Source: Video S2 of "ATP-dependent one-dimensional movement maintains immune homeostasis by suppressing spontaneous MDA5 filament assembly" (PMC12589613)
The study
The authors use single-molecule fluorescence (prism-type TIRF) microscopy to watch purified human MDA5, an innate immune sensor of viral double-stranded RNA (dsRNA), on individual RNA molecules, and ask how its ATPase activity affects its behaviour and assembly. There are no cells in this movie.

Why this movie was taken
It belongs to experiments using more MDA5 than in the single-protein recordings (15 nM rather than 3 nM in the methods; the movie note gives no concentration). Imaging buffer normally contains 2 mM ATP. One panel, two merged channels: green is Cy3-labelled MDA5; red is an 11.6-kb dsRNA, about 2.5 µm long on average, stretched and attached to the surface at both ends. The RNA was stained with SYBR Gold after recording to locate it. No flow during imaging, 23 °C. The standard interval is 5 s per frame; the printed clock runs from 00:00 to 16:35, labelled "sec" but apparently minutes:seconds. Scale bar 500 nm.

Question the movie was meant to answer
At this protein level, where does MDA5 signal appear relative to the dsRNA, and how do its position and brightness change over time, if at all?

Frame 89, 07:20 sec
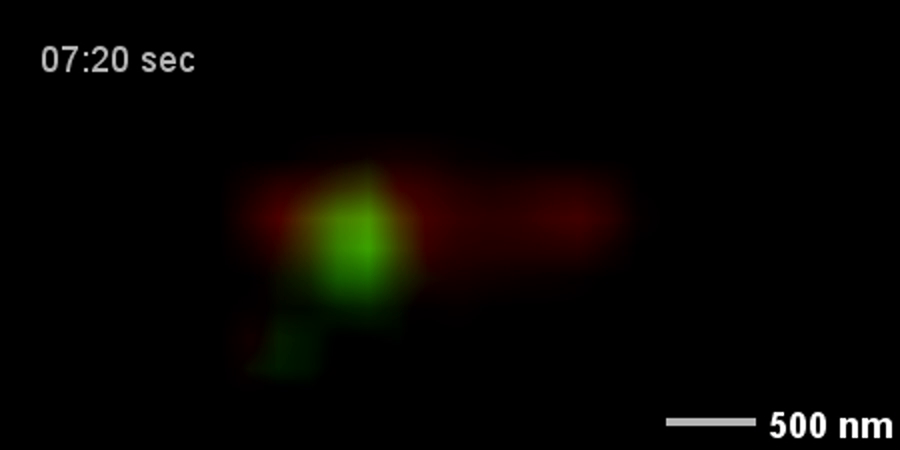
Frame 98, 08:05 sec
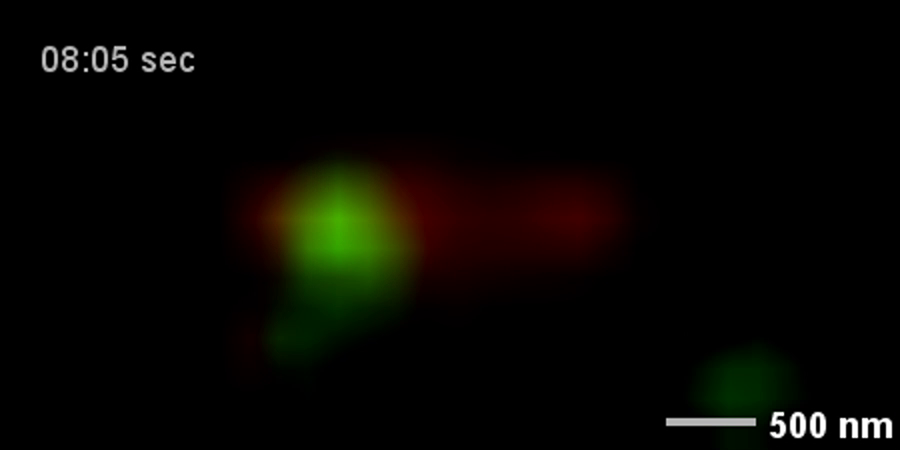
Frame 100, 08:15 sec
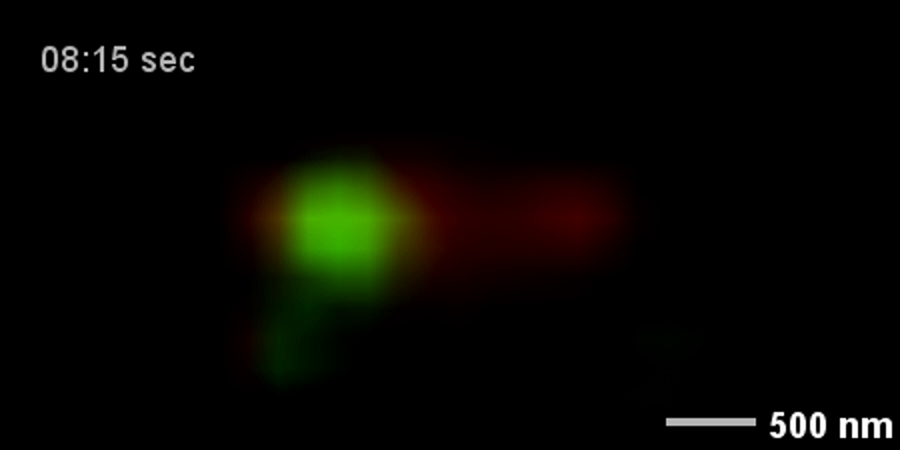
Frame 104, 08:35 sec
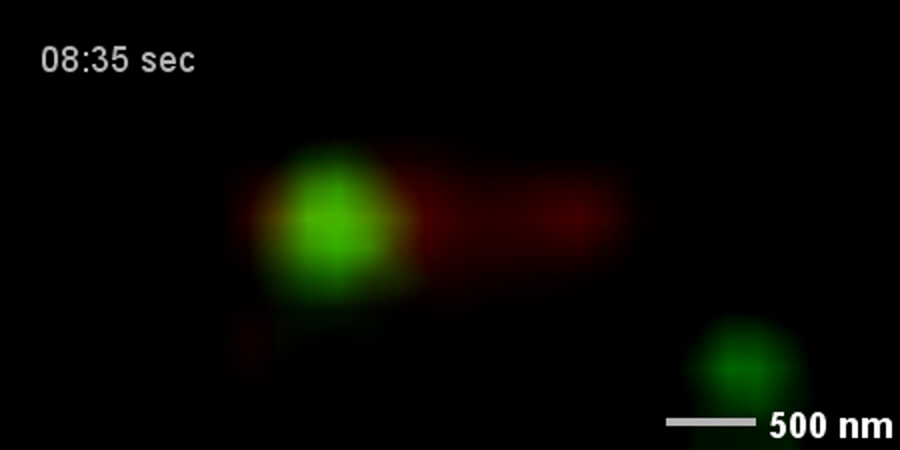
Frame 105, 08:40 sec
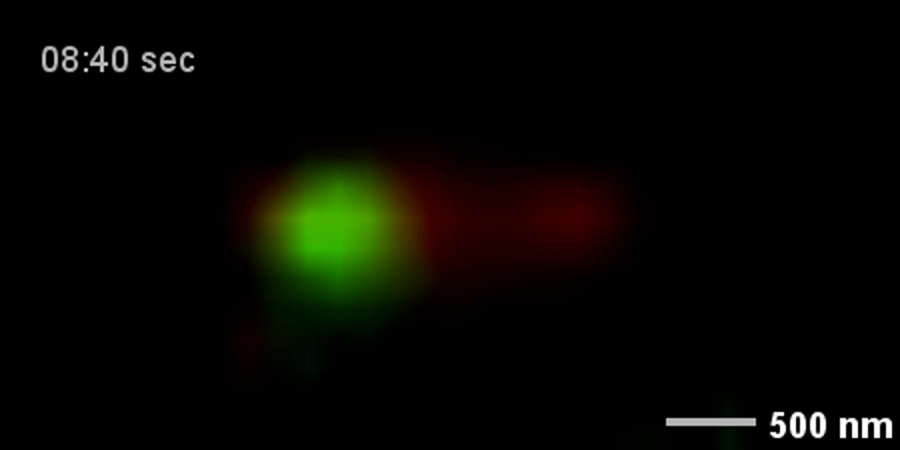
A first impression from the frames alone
MDA5 accumulates and moves in one direction at the same time, starting together. Seen: the dim spot stays near its first site through frame 68. From frame 69 it brightens strongly while its centre advances toward one RNA end at about 1.5 nm/s, in mostly same-direction steps. The recurring glass patch beyond the far end holds its place over the same period, so this is not stage drift. Inference: an MDA5 assembly may translocate while recruiting more protein, or recruitment may itself be directional. The background expects assembly and possible movement, but their shared onset is not explained. One molecule only, and core clipping hides true brightness after about frame 97.

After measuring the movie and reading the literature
Known moving MDA5 cluster; shared onset not established
In one recorded RNA molecule, a cluster of the immune sensor MDA5 brightens while its centre shifts towards one RNA end, which the paper already reports with controls; a sudden shared start of growth and movement is not supported.

What cannot be shown comes first. The claim that growth and movement start together at frame 69 fails in the one cluster filmed. Its intensity was already climbing from first appearance and is nearly flat across frames 63-72. Its position had probably begun to shift: a single line fits frames 47-113 as well as a bent one, while a weighted fit from frame 50 prefers a pause ending near 64. The spot is then too faint to choose between these, but neither picks 69. ATP dependence and protein number cannot be tested from either movie.

What is seen is MDA5, a sensor of viral double-stranded RNA, gathering on one RNA. Between frames 69 and 113 the cluster's centre moves 421 nm towards one end, at 1.74 +/- 0.06 nm/s, while thresholded intensity rises about 17-fold. Glass-bound spots do not follow in x, so stage drift is not the cause, although the small upward shift probably is drift. Most of the motion precedes display saturation.

Whether the molecules themselves move is less certain from these pixels. Both half-maximum edges advance, the leading one about twice as fast. The outermost rear signal halves, then recovers after frame 93, and the inner rear never empties. Apparent broadening largely follows brightness and can come from the display floor. Growth at the front with loss at the rear would look similar.

The paper supplies the missing tests. It states that MDA5 molecules form foci while simultaneously translocating and cites this video. Fig. 2d seems to show the same molecule and Fig. 2e its kind of kymograph with intensity. Three further mobile foci brighten while moving in Fig. S3b, and three no-ATP kymographs in Fig. S3c stay put. ATPase-deficient mutants form no mobile clusters, and labelled single motors are tracked inside foci. The speed here, about 8 bp/s by the authors' convention, agrees with their single-motor 8.8 +/- 3.7 bp/s. Video S1, one motor, shows one-way motion at about 4.6 nm/s. A later tweezers study also reports cooperative, directional assembly.

One possible extra, slow draining of the cluster at the RNA end over some 330 s, did not survive a clean test for a pinned front and advancing rear, and Fig. 2e already plots a slow decline. Verdict: real, already reported, the shared-onset claim unsupported, low interest.

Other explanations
1) One-sided growth, pure or with loss at the rear (treadmilling), without individual motors moving: about 0.07. For: left edge advances about twice as fast as the right; rear recovers after 93; inner rear never empties. Against pure filling: the outer rear halves while the peak rises, p = 0.018, and the right half-maximum edge advances. Treadmilling is not excluded by these pixels; against it are the paper's tracks of single motors in foci and lack of foci without ATP.
2) Stage or optical drift for x: about 0.01. Against: glass spots at rest in x, 65-113. Small y shift probably is drift; after frame 113 an edge spot, cropped by the frame, moves -0.17 to -0.35 nm/s, so late motion is partly drift.
3) Clipping or display artefact for motion: about 0.01; motion over 69-97 precedes clipping. Apparent width is, however, largely explicable by the display floor.
4) Chance diffusion: about 0.01; steady 421 nm run, and the paper finds nearly all motors one-way.

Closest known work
Nearest: PMC12589613 (source; opened). Same phenomenon, probably the same molecule, with ATP and mutant controls; nothing new is left except an onset claim that does not hold up. PMC13036495 (opened, selected passages): tweezers and AFM show cooperative, directional MDA5 assembly, ATP-driven translocation and dsRNA compaction; differs in method and in proposing compacting filaments. PMC10783506 (opened, selected passages): ATP-driven LGP2 translocation on 27-bp dsRNA; different protein, no clusters. PMC10909783 (abstract only, not opened): cooperative ATP hydrolysis and filament disassembly.

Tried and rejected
Drift from glass spots (rejected in x, likely in y and partly late in x). Saturation as cause of motion (begins after most motion). Two-dimensional Gaussian fits excluding clipped pixels (parameters hit bounds; unused). Onset fits, unweighted and weighted, with simulation: disagree on the early pause, neither picks 69. Broadening: withdrawn after matching width to brightness. Rear emptying: narrowed after re-measuring over all y. Queue running off the end: weakened after the unclipped edge test (all). The half-maximum-centroid tracker recovered the visible run in Video S1, 583 to 796 px, about 4.6 nm/s.

